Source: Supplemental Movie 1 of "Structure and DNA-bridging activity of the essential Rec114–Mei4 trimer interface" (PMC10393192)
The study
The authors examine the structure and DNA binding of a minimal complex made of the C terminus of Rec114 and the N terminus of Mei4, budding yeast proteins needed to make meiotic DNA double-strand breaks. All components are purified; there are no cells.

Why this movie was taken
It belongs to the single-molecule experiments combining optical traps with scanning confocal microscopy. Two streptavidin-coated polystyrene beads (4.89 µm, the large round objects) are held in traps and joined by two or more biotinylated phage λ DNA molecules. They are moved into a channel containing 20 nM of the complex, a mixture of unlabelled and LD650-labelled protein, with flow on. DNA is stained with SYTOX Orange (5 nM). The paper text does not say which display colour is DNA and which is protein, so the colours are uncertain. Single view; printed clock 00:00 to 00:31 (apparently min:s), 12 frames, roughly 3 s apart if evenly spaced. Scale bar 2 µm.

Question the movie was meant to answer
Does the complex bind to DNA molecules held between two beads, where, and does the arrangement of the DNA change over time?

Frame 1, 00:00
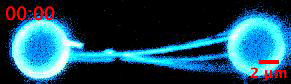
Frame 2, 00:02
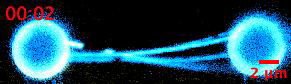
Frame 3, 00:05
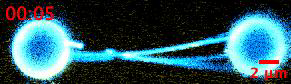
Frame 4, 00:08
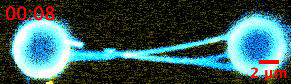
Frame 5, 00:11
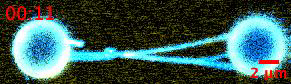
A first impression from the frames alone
Slack DNAs draw together from the junction outward as the complex arrives, then stop about a micrometre short of the far bead. Seen: within about 6 s of protein entering, the broad fluctuating lower band becomes about half as wide. The point where it splits advances toward the far bead and stops as a short open Y, while the beads keep their spacing. Inference: duplex-to-duplex bridging that spreads from an existing contact, like a zipper, and stalls when bending toward separate bead attachments costs too much. If correct, this small Rec114–Mei4 core can coalign DNA and not only coat it. Not proven: there is no force trace and no protein-free version of this tether.

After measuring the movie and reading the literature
Meiotic protein zips neighbouring DNA strands together
In one tether, as a purified piece of the yeast Rec114–Mei4 complex flows in, loose DNA strands held between two beads are drawn into one thinner cable from their contact point outward, with the protein coat growing alongside; the authors already show and state this for this very movie.

What cannot be tested comes first. This tether has no protein-free pass under the same flow, no flow-off step and no force record, so cause rests on timing, on the other movies and on the authors' trials.

What is seen, in one tether: several DNA molecules join near the left bead and fan out toward the right, with a loose lower band. Protein is absent from the background in frames 1 and 2 and arrives in frames 3 and 4. The lower band hardly changes before that (-0.04 µm), loses 0.30 and then 0.25 µm in the two arrival intervals, and afterwards stays nearly flat. Its middle ends about half as wide; beside the bead it changes little. The other strands do not halve, and the beads move at most about 0.15 µm.

Thinning runs from the junction outward. In frame 3 protein covers only the part near the junction; by frame 4 it reaches about 3 µm farther, and the open Y carries none that can be detected. The match is imperfect: in frame 3 the band is already somewhat thinner just ahead of visible protein, and slight thinning near the junction precedes it. The fork then rests about 2 µm from the bead, with a clear hole of about 1 µm. The distance depends on threshold, and the mouth blurs in the last two frames.

Two of four other movies agree. In Movie 2 protein rises two- to three-fold on multi-tether arms but not on the single-tether arm, and dangling DNA joins by eye; arm width does not change measurably. In Movie 3, as protein signal falls, both forks widen at three thresholds. Movies 4 and 5 have no neighbouring tethers.

Bridging that spreads from a contact is the best account, about 90%. Flow alone is the main rival, about 7%. That separate anchors halt the fork is inferred.

None of this is new. The paper's title names bridging; its text on this movie says added protein lengthens both the bound stretches and the aligned DNA. Figure 5B shows this tether with arrowheads at the forks and protein ends. Figures S11 and S12 add initiation at crossings, reversal and a crosstalk check. The authors report 8 of 10 multi-tether trials. The preprint says the same. What is left is one stopping distance in one tether. Verdict: real, well interpreted, already reported.

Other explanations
1. Flow or channel change straightening slack DNA without protein (about 7%). For: protein and flow change together, and slight thinning precedes visible protein. Against: little narrowing in the protein-free interval 1→2, outward order, reopening in Movie 3. Untested directly.
2. Tension from bead motion (about 1%). Approach is at most about 0.15 µm by fit, 0.05 µm by registration; approach would loosen, not tighten, DNA.
3. Fading stain or display threshold (about 2% as main cause). Fading is real and may explain frames 11–12. Against: narrowing is abrupt at 2→4 and then flat while fading continues; the same at three thresholds.
4. Coating of each strand separately, no bridging. Against: single-tether arm of Movie 2 shows no rise. Movie 4's tether reads 49 against background 29, flat until a focus lands at the end; this excess may be white in the DNA colour table, so Movie 4 shows no growth rather than proving bare DNA.
5. Liquid-like capillary bundling: a variant of bridging, not separable here.

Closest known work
Nearest, opened: PMC10393192, the source; same tether, same event, same conclusion. Left over: only fork position against time and the stopping distance (n=1). PMC9882322, opened: its preprint, same statement. PMC13168374, opened in passages: ComEA bridging oligomers condense one DNA with about 0.1 pN; shares reversible bridging, differs in protein and in acting within one DNA. PMC5681504, abstract only: H-NS bridges between DNAs pulled apart by AFM. PMC9271091, abstract only: Sox2–DNA co-condensation force. PMC13308056, abstract only: capillary bundling of microtubules, an analogue.

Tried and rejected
Bead motion: too small. Focus change: control strands do not halve. Total DNA signal as evidence against bleaching: dropped, because saturated colours make it rise in one place and fall in another; the abrupt timing is used instead. Red signal in frames 1–2 as early protein: the DNA colour table turns white at high intensity, though trace protein there cannot be fully excluded. Late reopening in frames 9–12: not consistent across thresholds. A single stall distance: threshold-dependent. Outline width in Movie 2 arms: no consistent narrowing with protein, so Movie 2 supports bundling by eye and by protein signal only.

